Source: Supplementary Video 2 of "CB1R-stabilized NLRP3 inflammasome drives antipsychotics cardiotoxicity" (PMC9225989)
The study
The authors investigate how antipsychotic drugs, including olanzapine, clozapine and quetiapine, affect the heart, using treated mice, cultured heart muscle cells and human autopsy specimens.

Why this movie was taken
It follows the form and membrane integrity of living cells exposed to one drug. Rat H9c2 myocytes are filmed by time-lapse microscopy in one representative field, with recording started immediately after addition of clozapine (20 µM). It is a single panel: the grey image is transmitted light, showing cell shape; red, overlaid on it, is taken to be propidium iodide, the dye the paper describes for these recordings, which enters cells when membrane integrity is disrupted. The clock at top right reads h:min:s.ms and runs from 00:00:00.000 to 07:49:59.385, about 3 min per frame if frames are evenly spaced. Scale bar 75 µm. No untreated control is shown in this file.

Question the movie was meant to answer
Do the shape and membrane integrity of these cells change during clozapine exposure, and if so, how, when and in which cells?

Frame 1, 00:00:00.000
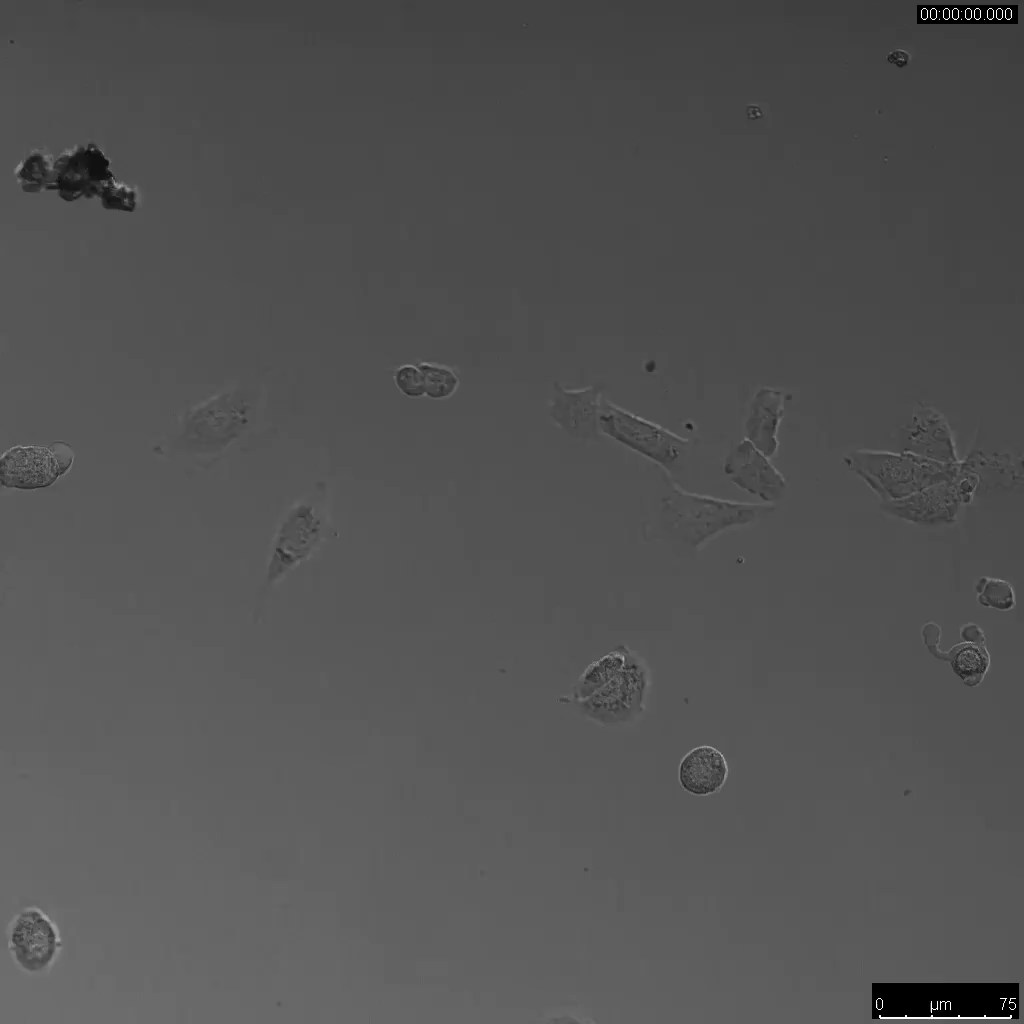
H9c2 cells are a myoblast line derived from embryonic rat heart. They do not beat like adult cardiomyocytes, but when healthy they hold a flat, spread shape through actin stress fibres pulling against adhesions to the dish, and their intact plasma membrane keeps out propidium iodide, which fluoresces strongly only once it reaches nucleic acids inside. The experiment asks whether 20 µM clozapine breaks down that shape, that barrier or both, and in what order, since the order helps separate ways of dying: shrinkage and blebbing with a still-sealed membrane suggest apoptosis, whereas swelling with early dye entry suggests lytic death.

At the start the population is already mixed. Many cells are adherent, including thin spindle or polygonal cells and small groups touching edge to edge, but several are rounded, one at the edge of the field carries a smooth, clear bleb, another extends bulbous protrusions, and one body is pinched into two lobes, which could be a single cell with a large bleb or two cells. Because the drug has only just been added, these cells were probably stressed or poorly attached beforehand. The dark clump is probably debris or precipitate. No propidium iodide signal is visible in any cell, so even the rounded and blebbed ones show no detectable membrane leak yet.

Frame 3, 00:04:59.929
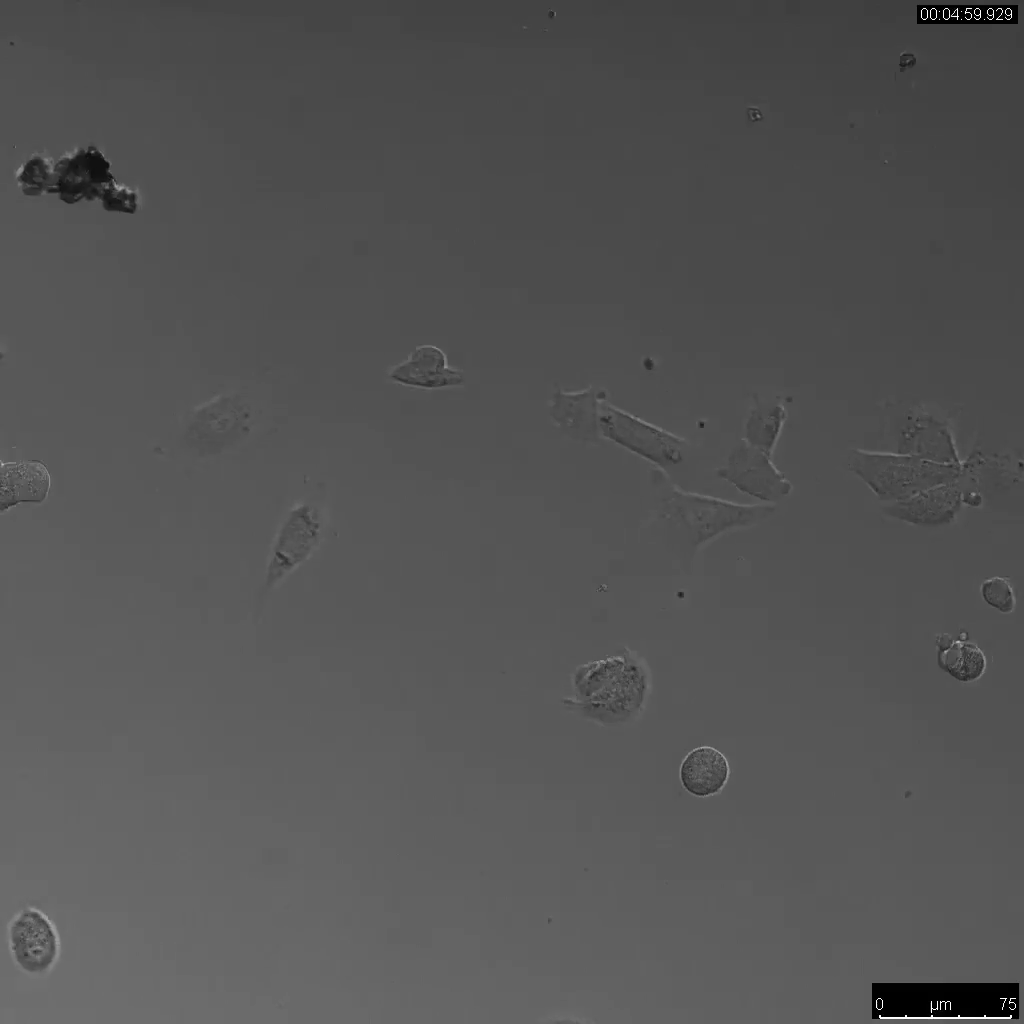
Five minutes into clozapine, the cells already rounded or blebbing at the start are the most active, and their movements suggest working cytoskeletons. The cell with long bulbous protrusions has lost its stalked bulb and become compact, with smaller blebs. The bleb was probably drawn back: blebs swell where membrane detaches from the cortex, and pulling them in requires actin reassembly and myosin contraction, hence ATP, although a shed bleb could look similar. Its small neighbour has also smoothed its outline, while the bleb-bearing cell at the field's edge now ends in a broad, blunt bulge.

The two-lobed body has become a spindle with one dome rising from its side. That looks like a single attached cell carrying a large bleb, though one of two cells spreading beneath the other would look much the same at this moment.

Most spread cells keep their outlines and contacts, and no propidium iodide signal appears. Shape is therefore changing without detectable leakage, but without a control these early movements cannot be assigned to clozapine.

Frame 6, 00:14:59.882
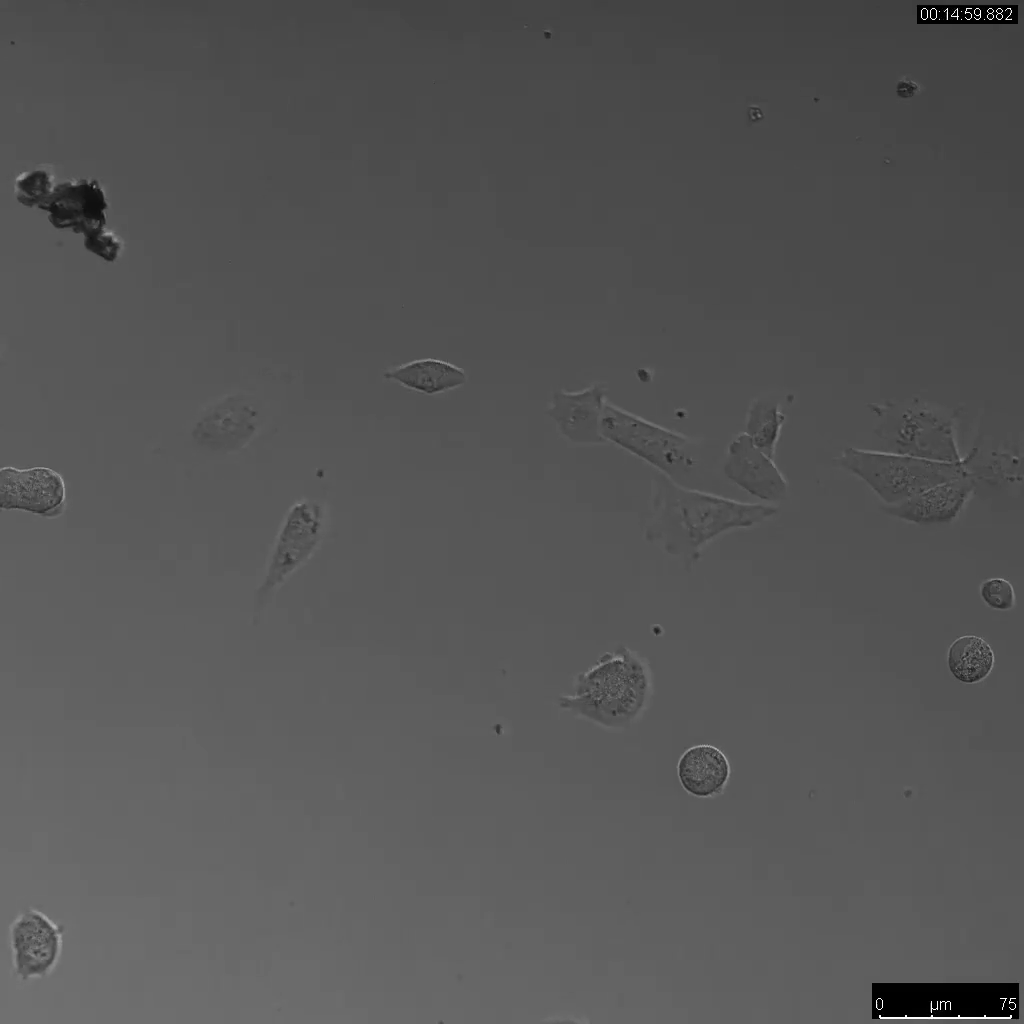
Fifteen minutes into clozapine, several of the most disturbed cells are regaining smoother outlines, so blebbing at this stage can be reversed. The cell that began with bulbous protrusions still had several blebs at ten minutes but is now a smooth sphere, and a knob beside the large cell cluster has also gone. Retraction is the likely cause, with actin and myosin rebuilding the cortex beneath detached membrane, although shedding remains possible. A smooth outline alone does not show that such a cell has recovered.

The spindle with the dome is one blebbing cell: its bulge shifted to another side by ten minutes, then disappeared, leaving a single tapered spindle. The bulging cell at the opposite edge now has granular contents reaching its rounded end, suggesting cytoplasm has flowed forward.

The oval cell below it has put out small edge protrusions, consistent with attempted spreading. Contacts in the spread groups largely persist, and no propidium iodide signal appears. Recovery from handling could explain this as well as any drug effect.

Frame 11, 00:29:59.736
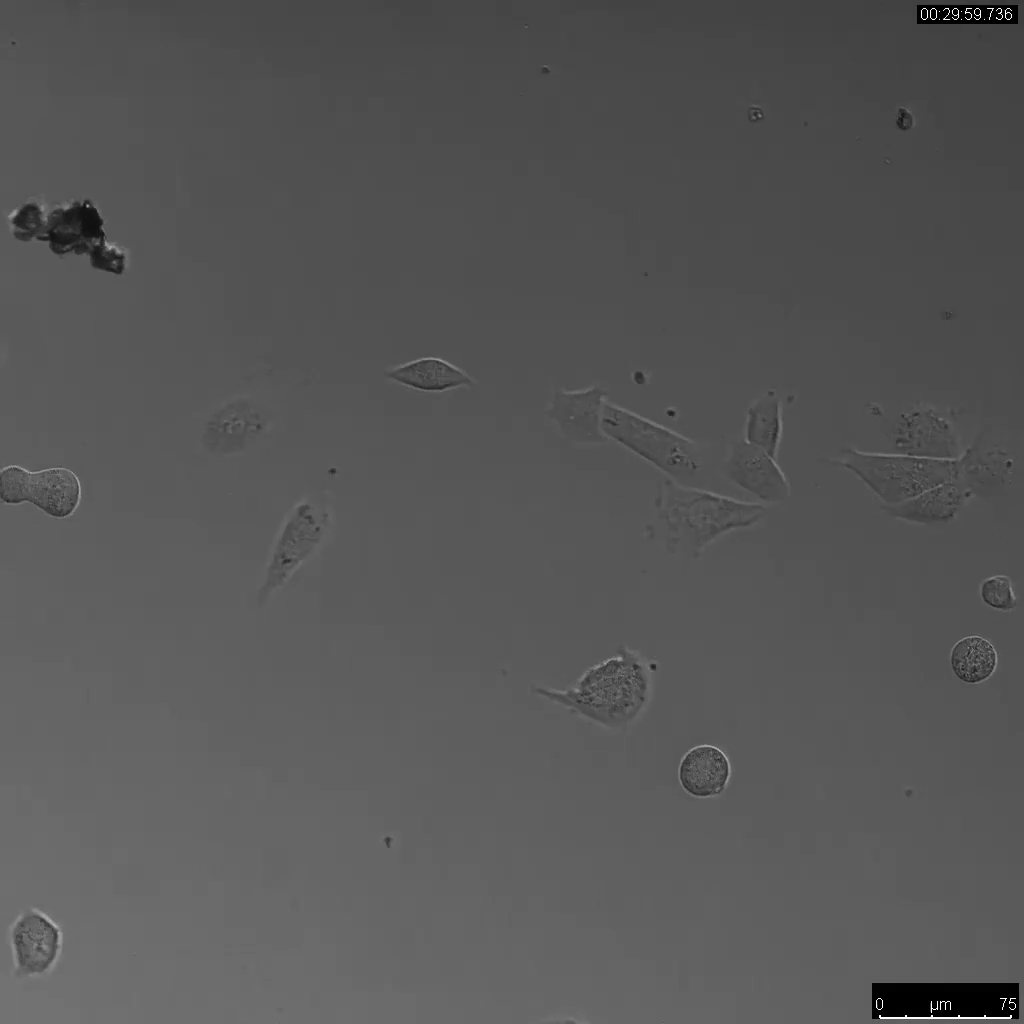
Half an hour into clozapine, several cells are still actively remodelling their shape. The large granular cell has drawn its short stub out into a thin, tapered process about twice as long, and the spindle cell has sharpened and lengthened its tips. Both changes suggest working actin, adhesion and probably microtubules, which a cell losing its energy supply would struggle to maintain.

The cell at the field's edge has moved about 10 µm inward, and its waist has narrowed between two rounded lobes. Cortical contraction squeezing cytoplasm forward would explain this, as in bleb-driven movement of poorly attached cells, but a cleavage furrow is also possible.

The oval cell below it has withdrawn its edge protrusions, so the spreading I suggested earlier was not sustained. The two smooth spheres stay round and have not respread. The spread groups largely keep their contacts, and no propidium iodide signal appears, so there is still no detectable membrane leak.

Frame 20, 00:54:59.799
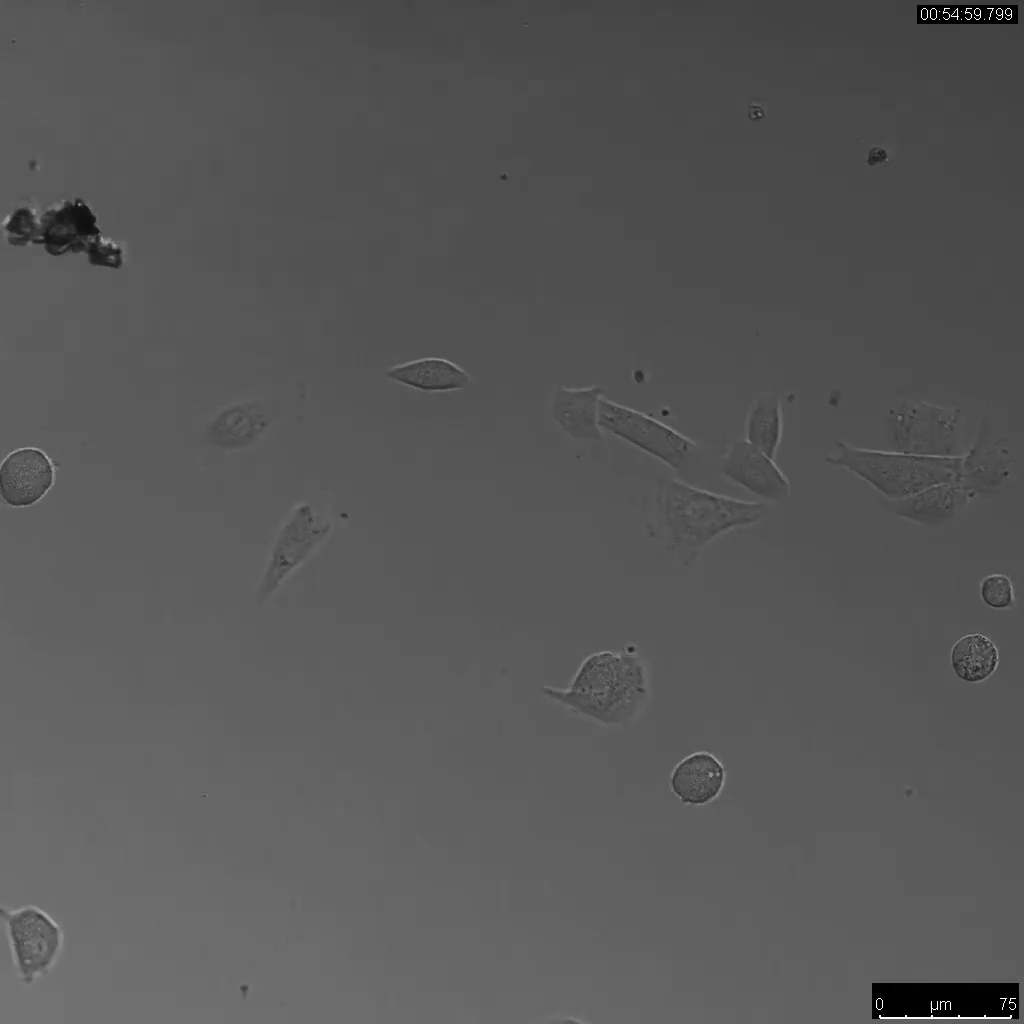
The dumbbell-shaped cell at the field's edge has resolved its constriction without dividing. Its waist vanished within about five minutes, between 35 and 40 minutes, leaving one sphere about 30 µm across. A local ring of cortical tension probably relaxed, letting pressure and surface tension round the cell up. This argues against the cleavage furrow I offered earlier, unless a furrow regressed. The cell also moved back outward, so its inward movement was not sustained migration.

Other cells are still gaining adhesion: the large granular cell has flattened and broadened as its process shortened, and the oval cell has become angular, with fine new edge extensions, so its attempt at spreading has resumed. The sphere nearest the granular cell is less regular and now contains small bright vesicles. Clozapine, a weak base, could swell acidic compartments, but these may be ordinary vacuoles or lipid droplets.

The spread groups keep their contacts, and no propidium iodide signal appears: at 55 minutes shape remains dynamic, with no detectable leak.

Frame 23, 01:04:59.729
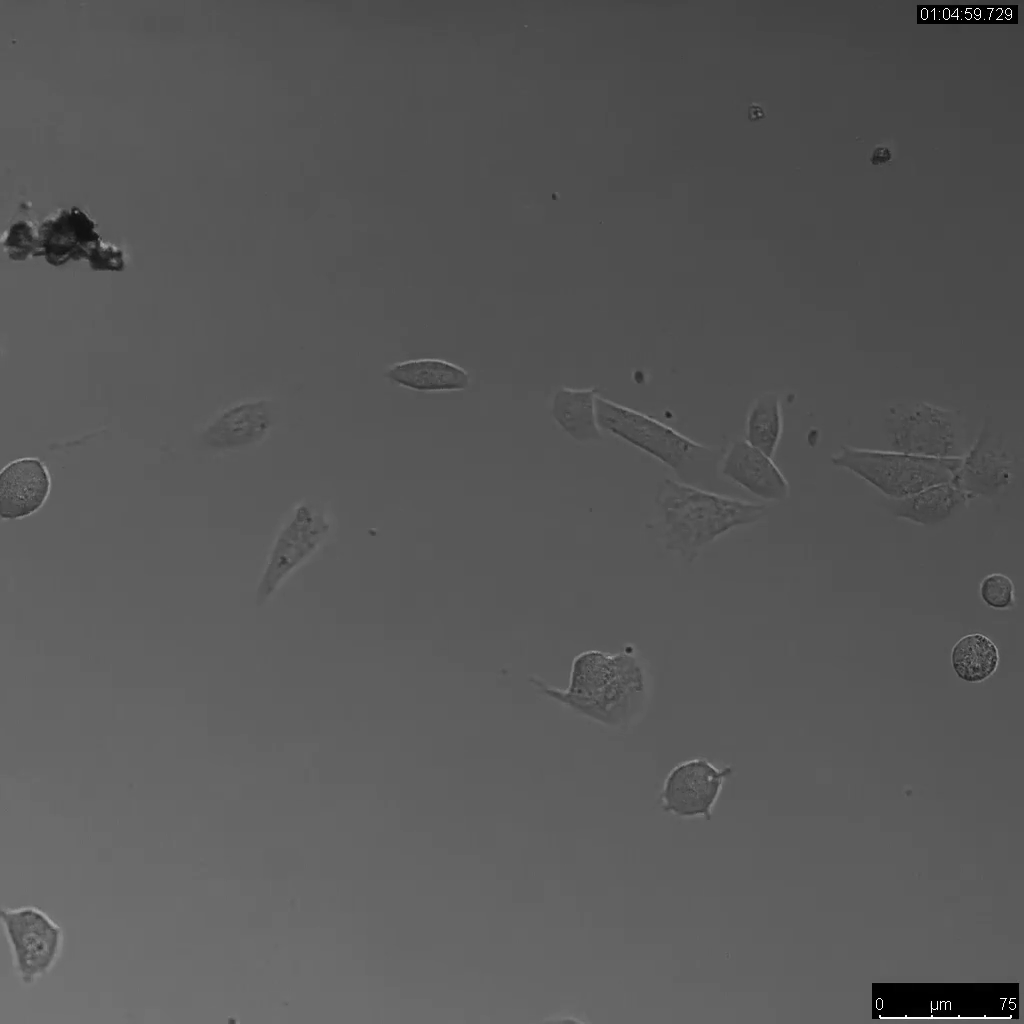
The sphere nearest the large granular cell is now starting to extend rather than staying rounded, which suggests its cortex and actin machinery still work an hour into clozapine. Short projections appear by 60 minutes and become longer and more numerous by 65. They are narrow and pointed rather than smooth and bulbous, so actin-based probing or early attachment fits better than renewed blebbing, though retraction fibres are possible. The bright spot sits at the base of one projection, so part of what I called vesicles may have been a membrane fold, weakening the link to clozapine-swollen compartments.

The granular cell has lengthened its thin process again while its body bulges beside a flatter skirt, probably from uneven adhesion and contraction. The edge cell has become more oval; a faint strand has appeared nearby, but its attachment is unclear.

Spread groups keep their contacts, and no propidium iodide signal appears, so remodelling continues without detectable leakage.

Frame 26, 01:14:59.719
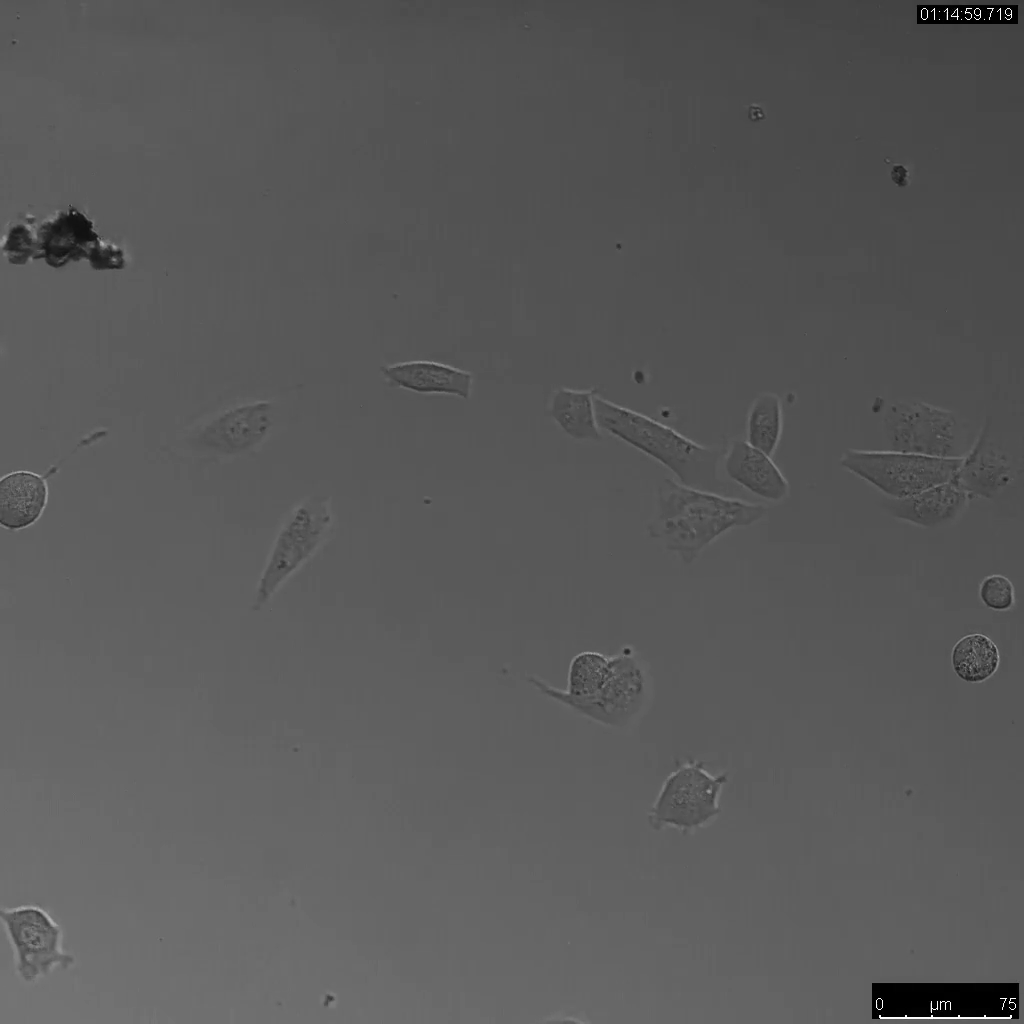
The former sphere near the large granular cell is now spreading, so an hour and a quarter into clozapine it can still build adhesions. Its outline has become polygonal and its interior flatter, with short projections around the rim, which favours actin-driven attachment over the retraction fibres I had allowed for.

The spindle cell has widened one pointed end into a blunt, two-cornered edge, and the angular cell at the field's edge has pushed out a new foot, both consistent with local actin assembly.

The rounded edge cell put out a nub by 70 minutes and is now joined by a thin thread to the nearby strand, which has become thicker and beaded. This could be a membrane tether or a thin protrusion.

A clearer boundary now divides the granular cell's domed part from its flatter part, so it may be two overlapping cells rather than one unevenly attached cell, though a deep fold remains possible.

The groups keep their contacts, and no propidium iodide signal appears.

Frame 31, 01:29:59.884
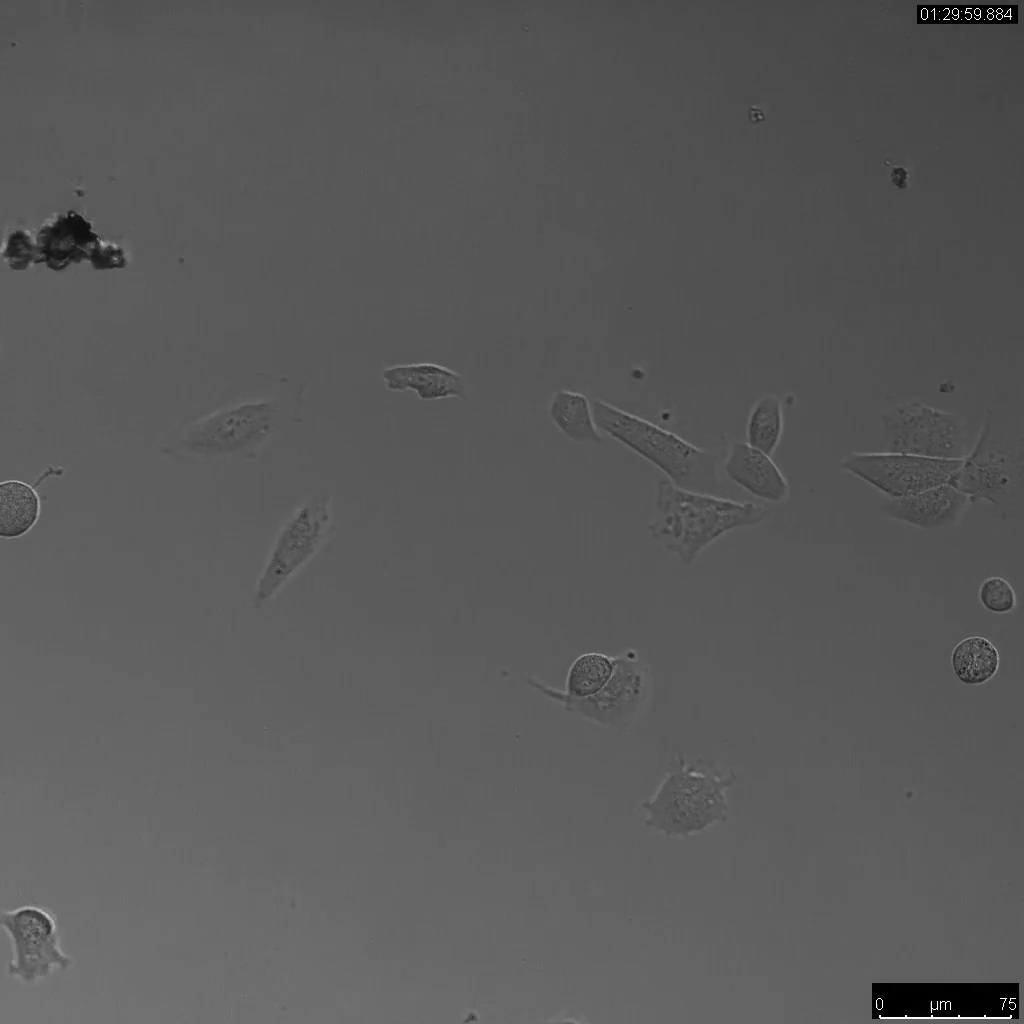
Ninety minutes into clozapine, the spindle cell has turned irregular, the first clear disturbance in a cell that had been smoothly spread. It stays smooth until about 80 minutes, shows small bulges at both ends by 85, and by 90 is shorter, with a notched, lobed side. Local loss of adhesion with cortical contraction or blebbing would explain this, though vigorous ruffling could look similar, so it may be remodelling rather than injury.

The edge cell's thread keeps its length until 85 minutes, then shrinks from about 40 to under 20 µm and kinks within five minutes. That fits release of a distal attachment and recoil of a tensioned tether, with the beaded strand drawn in.

The former sphere is still broadening and flattening. A rounded outline now encloses the domed half of the granular pair, strengthening the two-cell reading. The spread groups remain in contact, and no propidium iodide signal appears, so shape is still changing without detectable leakage.

